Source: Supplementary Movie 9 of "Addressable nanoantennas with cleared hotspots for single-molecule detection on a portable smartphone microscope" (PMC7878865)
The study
The authors build DNA origami structures that hold two 100 nm silver nanoparticles with a free gap between them, the hotspot, meant to amplify the fluorescence of a dye placed there. They test these nanoantennas in a DNA detection assay and on a portable, battery-powered smartphone microscope.

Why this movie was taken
It is one of three recordings of the assay in human blood serum. There are no cells. Nanoantennas fixed on a glass coverslip, each with three capture strands in the hotspot, were incubated for 2 h at 37 °C in heat-inactivated serum spiked with target DNA (a 34-nt OXA-48 antibiotic-resistance sequence) and an imager strand carrying the red dye Alexa Fluor 647, then washed. Captured target can bind the imager. Single grey panel: brightness is light passing the red emission filter under 638 nm laser illumination, collected by a low-NA (0.25) lens onto the phone's monochrome camera. The buffer contains a photostabilising, oxygen-removing system. No clock or scale bar; the frame interval of this movie is not stated, and many frames are repeats.

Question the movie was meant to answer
After the assay in serum, what signal does the smartphone microscope record, and how does it behave over time under illumination?

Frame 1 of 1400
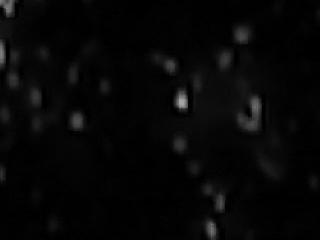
Each nanoantenna is a DNA origami scaffold holding two 100 nm silver particles, and the gap between them concentrates the laser field and speeds dye emission. Three capture strands in that gap can each pair with part of an OXA-48 target strand, whose remaining bases then bind an Alexa Fluor 647 imager. A complete sandwich therefore puts dye in the hotspot, where amplification should make one or a few molecules visible even to a lens that collects little light. Serum challenges this chemistry with nucleases, sticky proteins and autofluorescence.

At this first frame the incubation and wash are over, and the surface carries scattered, separate emitters on a dark background, so little free imager or glowing serum residue remains. Their brightness differs widely, probably reflecting one to three bound imagers, differing particle gaps and orientation to the laser polarisation. The hooked patch is more likely several unresolved antennas or an aggregate than a single one.

One frame cannot separate captured target from imager stuck nonspecifically, serum fluorescence or leaked silver scatter. Continued illumination is the test: one to three dyes should blink and go dark in abrupt steps, whereas scatter should stay constant and large aggregates should fade gradually. The oxygen-removing buffer should delay that loss.

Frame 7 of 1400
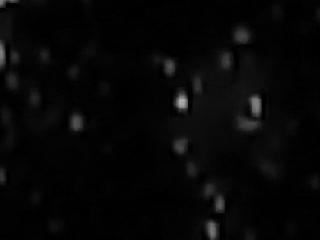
Individual emitters are already losing signal independently, as expected if each holds only a few Alexa Fluor 647 dyes. In the sparser half of the field, one weak spot is gone by frame 3 and another sinks almost to background between frames 3 and 6, while the brightest antennas hold steady and a faint neighbour of the brightest one gains slightly. A fall in laser power or focus would probably have affected them together. The likely cause is dye entering a dark state or bleaching; unbinding of the imager is possible, and only a return of signal would show blinking. Video compression makes the faintest losses less certain.

The hooked patch separates into a brighter upright spot and a dimmer arc. This favours several unresolved emitters changing separately over one rigid aggregate, though compression may sharpen the split. Steady scatter explains the fading spots poorly, but fading cannot tell captured target from nonspecifically stuck imager.

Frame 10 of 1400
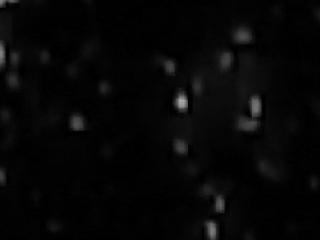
Dyes on separate antennas are switching in opposite directions, as expected when each spot's light comes from only a few Alexa Fluor 647 molecules. In the sparser half, a barely visible emitter becomes a clear spot by frame 9, while a weak neighbour that was clear at frame 7 has gone by then. In the chain below the brightest antenna, one dim emitter sinks almost to background and the next weakens, yet the brightest antenna barely changes. Laser or focus drift would hardly produce this mix.

The gain is the first clear rise from near background, and it may be the same emitter that sank earlier. Recovery from a reversible dark state is the likeliest cause, so some earlier losses may not be permanent bleaching. New imager binding is less likely after the wash, though not excluded. The losses could still be blinking or bleaching, and compression may make the steps look sharper or mistimed. None of this shows that the imager is held by target.

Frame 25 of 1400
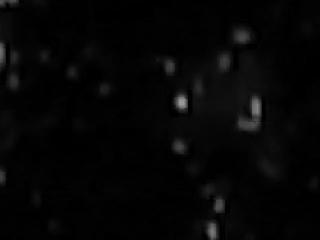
The brightest isolated antenna in the sparser half goes dark in one abrupt step. It holds nearly constant through frame 23 and is almost at background by frame 25, while the brightest antenna and most other strong spots stay lit, so this was not a lapse in the laser. A steady plateau followed by a sudden drop is what a single active Alexa Fluor 647 in a hotspot should give, probably by bleaching or entering a long dark state. Release of the imager or of the whole antenna would look the same. If the silver pair is still attached, its scatter contributes almost nothing here, so the light came from dye.

Two weak emitters nearby are clearer by the end, one having faded earlier, which fits blinking but is close to compression noise. The hooked patch's split comes and goes without a lasting brightness change, so I withdraw it as evidence for separately changing emitters.

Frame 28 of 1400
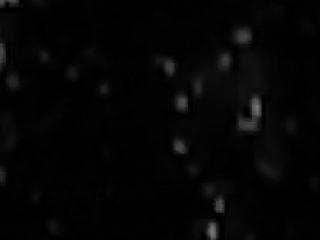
The brightest antenna, steady until now, loses a large part of its signal in one abrupt step, yet stays clearly lit. It falls between frames 25 and 27, to perhaps half its former brightness on screen, and holds there at frame 28, while the antennas around it and the hooked patch barely change, so the laser and focus are not to blame. A partial step is what a hotspot holding two or three Alexa Fluor 647 imagers should give when one dye bleaches or enters a dark state and the rest keep emitting.

The remaining light is probably dye, since the antenna that went dark earlier left almost no scatter, though scatter could differ here. Two unresolved antennas, or a single dye shifting within the gap, could also produce this step. A second drop to background would support remaining dye. Near the field's edge, a weak emitter also disappears, again independently.

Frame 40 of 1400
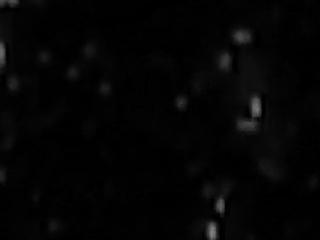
Several neighbouring antennas lose dye emission at about the same time. Two that were clearly lit through frame 36 are essentially dark by frame 40, one of them at the head of the chain. Between them, the antenna that was brightest at the start and lost half its signal by 27 drops again, to roughly half of what was left, and the faint emitter beside it nearly vanishes. The hooked patch and other strong antennas hold steady, so the whole laser has not weakened. Alexa Fluor 647 is probably bleaching or entering long dark states.

The formerly brightest antenna had held a flat half-level since 28, so a further loss there shows that the light left after its first step was dye and not constant silver scatter. That fits two or more dyes at first. The new, intermediate level could be another dye lost, or one dye blinking within the exposure.

Such clustering is suspicious: compression may have bunched separate losses, and a local illumination change is possible. A weak emitter in the sparser half brightens meanwhile, consistent with blinking. Target-specific capture remains untested.

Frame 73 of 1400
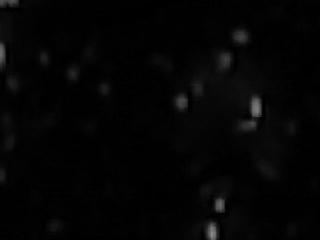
The antenna that was brightest at the start now completes a clear blink, the strongest evidence so far that dye can recover from a dark state. It is back at its half-level by frame 45, weakens by 51, is at background from 58 to 70, and returns by 73 to the same half-level. The same spot returning makes loss of the antenna very unlikely, and constant silver scatter cannot explain it. Alexa Fluor 647 has probably entered a long-lived dark state and come back; fresh imager binding is less likely after the wash.

A half-level that switches off to nothing and back as a unit suggests that one dye carries all of it. The first step by 27 was then probably the loss of another dye in this hotspot, while the dip at 40 was only a blink and says nothing about a further dye.

Its faint neighbour reappears by 45 and stays visible through the other's dark period, so they switch independently. Meanwhile the hooked patch's upright spot stays bright, and a weak chain emitter fades by 73.

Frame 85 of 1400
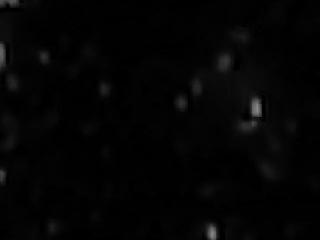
Three antennas lose nearly all their dye emission at separate moments, as expected when each depends on one or a few active Alexa Fluor 647 molecules. A bright one near the lower edge is still clear at frame 76 but gone by 79. The outermost antenna above the hooked patch holds through 81 and is only a faint trace by 85. A weaker antenna in the sparser half dims by 76 and is close to background by 85. A faint emitter in the chain also reaches background by 79.

The lower-edge loss is the most informative: its close neighbour stays lit, which argues against a local dip in laser light or focus. The dye there has probably bleached or entered a dark state, though release of the imager or antenna would look the same. Little light remains at its position, so silver scatter again contributes little.

A weak emitter beside the hooked patch brightens at 75 and then fades, possibly a brief blink but close to compression noise. The hooked patch persists, so it may hold more dyes or more stable ones.

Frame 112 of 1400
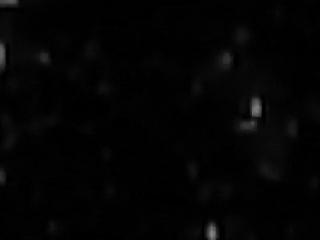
The antenna that was brightest at the start, one of the pair near the hooked patch, loses its remaining dye emission: it is back at its half-level at frame 94, almost at background by 100, and still dark at 112. A single level that ends in loss again suits one last active Alexa Fluor 647 in this hotspot, now bleached or in a long dark state, though imager release would look the same. Its partner dims at 97 and 100, recovers at 103 and 106, then falls again, so the two switch independently.

In the chain, a faint emitter that had been at background since 79 is lit again by 112. That dark spell of about thirty frames supports a reversible dark state better than the shorter flickers do. In the sparser half, one antenna dims by 107 and is bright at 112, a brief change only. Another, near the edge, weakens from 99 and is gone by 107 without returning so far.

The hooked patch's upright spot and the bright lower-edge spot hold nearly steady throughout. Several dyes could average out their blinking, but aggregates or steady scatter would also persist, so these two spots are weaker evidence for single-molecule detection than the ones that switch.

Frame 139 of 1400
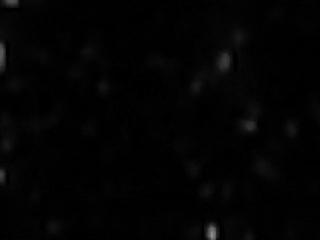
The upright emitter in the hooked patch, the steadiest strong signal so far, now loses nearly all its dye emission. It holds its level through frame 130, falls to about half by 135 and leaves only a faint trace at 139, while the dimmer arc below and the bright lower-edge spot stay lit. Two Alexa Fluor 647 imagers going dark one after the other in a hotspot would explain the intermediate level, but so could one dye switching off partway through an exposure, or compression blending frames. Bleaching or a long dark state is likely; imager or antenna release is not excluded.

This corrects my last note: steady scatter or a large aggregate now poorly explains the upright spot. The arc's survival also supports at least two separate emitters in the patch.

In the sparser half, an antenna fades by 121, recovers by 135 and is nearly dark at 139, further evidence of reversible dark states. None of this tests target specificity.

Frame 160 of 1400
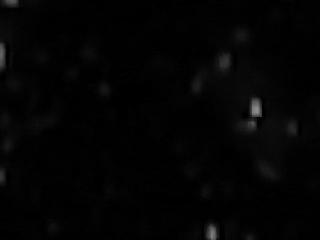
The upright emitter in the hooked patch recovers from its dark state. It stays near background from frame 139 through 157, then is back by 160 at the same position, among the brightest in the field, while the arc beneath and the bright lower-edge antenna stay lit. An intact antenna whose Alexa Fluor 647 returned from a long-lived dark state explains this best, so the loss was not permanent bleaching or antenna release. New imager binding is unlikely after the wash. In other work, such cyanine dyes enter long-lived reduced dark states in oxygen-depleted buffers, and this buffer may favour them too.

The rise within three frames weakens my earlier two-dye explanation for the half-level at 135, since two dyes would probably have to recover almost together; one dye switching partway through an exposure, or frame blending, is simpler. Constant silver scatter is now excluded as this spot's main signal, though target-specific capture is still untested.

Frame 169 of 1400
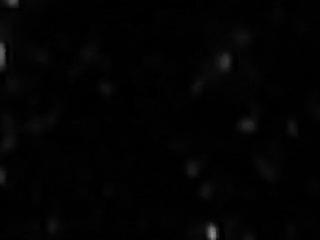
The upright emitter in the hooked patch goes dark a second time. It holds its recovered brightness through frame 165 and is at background by 169, while its lower neighbour and the bright lower-edge antenna stay lit. Two full swings between a similar bright level and almost nothing point to one active Alexa Fluor 647 in the hotspot, since several dyes would have to switch together each time. This bright spell was far shorter than the first, as random switching allows. The dye may have re-entered a dark state or bleached; only another return would tell.

With it dark, the neighbour appears as a compact, rounded spot. The arc was therefore probably an image-processing effect beside a bright emitter, and the patch is more likely two neighbouring antennas than an aggregate.

The emitter to one side nearly vanishes at 163 and returns by 165, probably a brief blink. Another below the patch brightens from 165 to 169, again independently.

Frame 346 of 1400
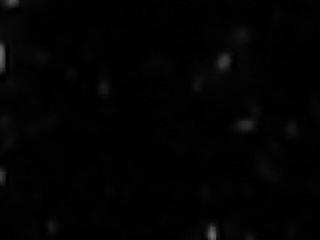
The steady lower-edge antenna loses about a third of its signal in one step near frame 180 and then holds the new level through 346. The emitters near it keep their brightness, so this is not a fall in laser power. A clean partial step is what several Alexa Fluor 647 dyes in one spot should give when one bleaches; it also shows that at least part of this persistent light is dye.

Two other fates appear. The weak emitters below the patch lose their emission for good so far: one is dark by 178, and its partner is only a faint trace by about 228. In the patch, the light narrows and shifts to one side between 223 and 226 and broadens again between 337 and 340. The lower spot therefore contains two close emitters, and one of them spends about 110 frames in a reversible dark state while the other stays lit.

The emitter to one side of the patch and one antenna in the sparser half alternate between clear and weak. Their dips last only a few frames, so they are fast flicker or recording noise in dim spots, not long dark states.

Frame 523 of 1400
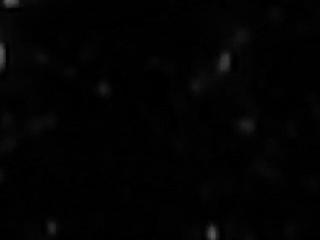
The surviving antennas hold their levels, with almost no net loss of dye emission over this stretch. The bright antenna above the patch, the lower-edge one and both emitters in the lower part of the patch keep the same mean brightness, so the early wave of losses has given way to a stable remnant. These spots may hold the more photostable Alexa Fluor 647 dyes or several dyes each; a scatter contribution is not excluded for them.

The dimmer spots flicker. The emitter to one side of the patch is clear at frame 405, almost dark at 435, bright at 493 and nearly gone at 523, and the bright antenna's faint companion varies out of step with it. These swings last only a few frames and leave the mean unchanged, so they are fast blinking or recording noise, not dark states lasting from one of these frames to the next. Independent timing still argues against laser fluctuation. An emitter at the field's edge that looks nearly gone at 523 behaves the same way.

The patch's faint upright arm is slightly stronger near 405 and gone by 435, but it stays far below its early brightness, so no recovery of the upright emitter is shown. One weak emitter in the sparser half, dark since about 292, comes back near 454, a longer reversible dark state.

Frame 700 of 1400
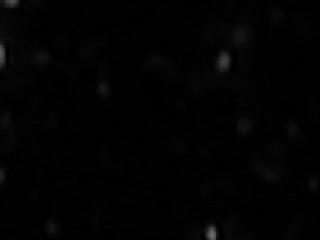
One of the two emitters in the lower part of the patch goes dark abruptly. The spot stays clear through frame 646, loses most of its light by 649, and what remains at 700 is weaker and shifted away from where the brighter member lay, while the bright antenna above and the one at the lower edge stay lit. The Alexa Fluor 647 on the brighter member has probably bleached or entered a dark state, leaving its neighbour as the weak remainder.

The emitter beside the patch shows the clearest long dark state so far. It flickers about a steady mean until 580, is flat at background from 583 to 664, and is fully back by 667. A dark spell of over eighty frames with an abrupt start and end is different from its usual flicker, and return at the same place makes bleaching or loss of the antenna untenable. A weak emitter in the sparser half goes dark near 598 and stays so.

The bright antenna's companion and two antennas in the sparser half vary within a few frames about nearly constant means, which is flicker or recording noise. Recoverable dark states therefore persist as total emission slowly declines.

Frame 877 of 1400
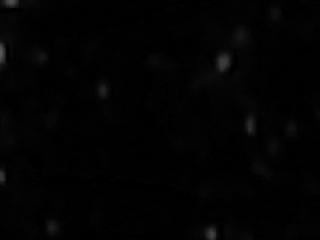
Dye emission returns in the lower part of the patch. The spot brightens and broadens abruptly by frame 733, then loses its other half between about 770 and 781, leaving a narrow emitter shifted to one side. The one that comes back had been dark since 649, so its Alexa Fluor 647 was in a dark state of more than eighty frames and not bleached; the one now lost is its close neighbour. The narrow emitter lies where the patch narrowed before, between 226 and 337, and well below the upright emitter, which shows no recovery.

The lower-edge antenna drops by more than a quarter near 757 and stays at the lower level. This second clean step in a spot that never goes dark supports several dyes there, losing one at a time.

Near the field's edge in the sparser half, an emitter appears by 727 at a place that was dark from the first frame, flickers until 757 and does not return. A dye leaving a dark state it was in before recording began, or a late arrival, would explain it equally well. The bright antenna keeps its level, and its companion and the sparser half's lit antenna flicker about steady means.

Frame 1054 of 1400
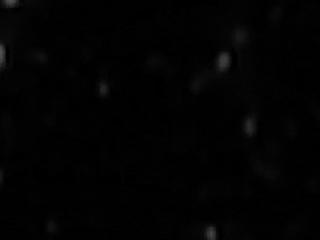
The surviving antennas hold steady, with little bleaching and no long dark spell among the brighter ones. The bright antenna, the lower-edge antenna and the patch's remaining emitter keep their mean levels through frame 1054, so the dyes still lit this late are the stable minority.

What changes is flicker. The lit antenna in the sparser half seems to vanish at 1025, but it is clear a few frames before and after, so any dark state there was very brief. The bright antenna's companion flares at 936 and is weak again within about ten frames. The emitter beside the patch rises and falls just as quickly. Fast Alexa Fluor 647 blinking would look like this, but so would camera and compression noise in spots this dim, and neighbouring stronger spots do not follow, so laser drift is not the cause.

One weak antenna near the lower edge becomes dimmer on average towards the end of this stretch, perhaps losing a dye.

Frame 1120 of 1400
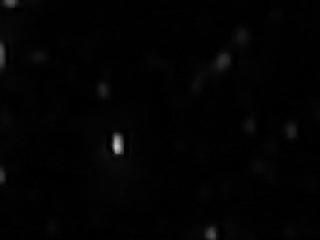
A strong emitter switches on in the sparser half of the field, at a place that has shown only background since the first frame. It is dark through frame 1114, partly lit at 1117 and at full level by 1120, the brightest spot in view and about as bright as the brightest antenna at the start. Its neighbours barely change, so a laser surge is excluded. It lies far from the bright antenna that went dark by 25, so this is not that dye returning.

An Alexa Fluor 647 dye in a well-coupled hotspot that was dark from before recording began is one explanation. Such long absences do occur: in the authors' recording of this dye placed directly in the hotspot, one spot stays dark for about 700 frames and comes back at the same place and level. A late-binding imager, or a fluorescent particle landing from solution, would look the same here; a one-step loss at a fixed position would favour a single dye.

In the patch, the narrow emitter weakens at 1117 to 1120 while the emitter beside it brightens, again consistent with independent blinking. The other sparser-half antenna flickers about an unchanged mean.

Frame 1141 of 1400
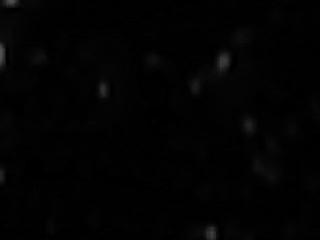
The emitter that switched on in the sparser half now goes dark in one abrupt step. It holds a steady level and a fixed position through frame 1129, then is at background by 1132 and stays dark to 1141, while neighbouring antennas remain lit. A flat plateau of about a dozen frames ended by one complete step favours a single Alexa Fluor 647 in a strongly amplifying hotspot, now bleached or in a dark state. A stray imager binding briefly, or a particle touching down and leaving, is not excluded, because nothing was seen at this place before. No residual light remains there, so silver scatter contributes little.

The patch's emitter recovers by 1123 and stays lit, so its loss at 1120 was a blink. The emitter beside it is gone by 1123, flickers faintly at 1127 and is nearly absent afterward, well below its usual mean, so it may have entered another long dark state or bleached. Their opposite switching is probably coincidence, because resolvable antennas are too far apart for their dyes to exchange energy.

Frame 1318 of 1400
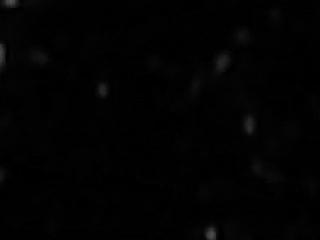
The bright antenna above the patch, steady for most of the recording, loses about a third of its signal in one step near frame 1170 and keeps the lower level through 1318. The lower-edge antenna and the patch's emitter do not change with it, so laser power and focus are not the cause. A partial step fits one of several Alexa Fluor 647 dyes bleaching or entering a long dark state, and shows that part of this persistent spot's light is dye.

A dim emitter at the field's edge drops to about half near 1261. The emitter beside the patch stays close to background throughout, so its loss by about 1126 has lasted far longer than its earlier dark spell.

The patch's emitter weakens near 1289 for only a few frames and otherwise holds its level. The lit antenna in the sparser half also flickers without any lasting change, and the two are not linked.

The strong emitter lost by 1132 shows no return, which makes bleaching more likely but does not exclude another long dark state or departure.

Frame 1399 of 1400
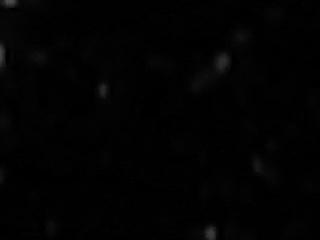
The last emitter in the patch loses its Alexa Fluor 647 emission abruptly and does not recover before the recording ends. It is clearly lit at frame 1321, at background by 1324 and dark through 1399, while the bright antenna above and the lower-edge one stay lit, which rules out loss of laser power. Near-complete loss in one step again fits one active dye, but this emitter came back after more than eighty dark frames earlier, so bleaching cannot be claimed.

In the sparser half, the lit antenna dims at 1359 and is clear again at 1372, and a weak emitter near the lower edge comes and goes. Both changes are within their usual fast flicker.

Over the movie, antennas incubated in serum give dye light that is lost one antenna at a time, mostly early, with some returns from long dark states and a few persistent spots that dim in partial steps. That supports detection of one or a few dyes on a phone; target specificity needs a no-target control.

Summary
Each DNA origami antenna holds two silver particles, whose gap amplifies the emission of dye placed there. Target DNA bound to the capture strands can hold Alexa Fluor 647 imagers in that gap. No cells are involved, and times are frame numbers because the interval is unknown.

At frame 1, after serum incubation and washing, about thirty separate emitters of varied brightness stand on a dark background. Losses come quickly: one strong antenna goes dark by 25, the brightest halves by 27, blinks, and is dark by 103, and by about 155 some three quarters of the recorded light above background is gone. Some losses are reversible. The patch's upright emitter goes dark by 139, returns at 160 and is dark again by 169, while its neighbours stay lit. From about 200 the survivors change little, apart from occasional abrupt steps and dark spells. A strong emitter appears at a new place by 1120 and is gone by 1132. About seven clear emitters remain at the end, most of them dim.

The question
The movie answers this partly. The phone records separate spots that hold plateaus, drop abruptly and sometimes return, as expected for one or a few dyes per hotspot. Frames 22–25 show a single step to background, 25–28 a partial step, 139–169 recovery and a second loss, and 1117–1132 a late switch-on and loss. Neighbours that stay lit exclude laser failure, and near-complete darkening makes silver scatter unlikely as the main signal of the switching spots. Many dim spots also flicker from one sampled frame to the next; this may be fast blinking or recording noise and is weaker evidence. Total emission falls, fastest early on. The movie cannot show that imager is held by target rather than stuck nonspecifically, nor give detection efficiency or dark-state durations in seconds. Those need a no-target serum control and a known frame interval.

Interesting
Some emitters return after long darkness. One emitter in the lower patch is dark from 649 to 733, its neighbour from about 226 to 337, and the emitter beside the patch from 583 to 664. In other work, reducing agents with little oxygen put such dyes into a dark radical-anion state (PMC7426933), and the oxygen-poor buffer here could favour a similar one. In the authors' recording of the dye placed directly in the hotspot, one spot returns at the same place after about 700 frames, so late imager binding is not required. Confidence is moderate. Changing the buffer's redox balance, or adding reactivating light, would test it.

Two emitters, near 727 and 1117, light up where nothing was seen from frame 1. They may be dyes that began dark, late-binding imagers or passing particles; I am unsure which. Removing free imager and repeating the count of late events would separate these.

The lower-edge antenna and the bright one above the patch never go dark, but they dim in clean partial steps: the first near 180 and 757, the second near 1170. Several dyes per spot fit best, so the light is not all scatter, though a constant remainder of scatter or serum autofluorescence is possible. The other two serum recordings also keep a few spots to the end, while the dye-only recording keeps no bright ones, which may point to something serum adds or simply to different exposure. Confidence is low. No-imager serum controls, and electron microscopy of the same antennas, would tell.

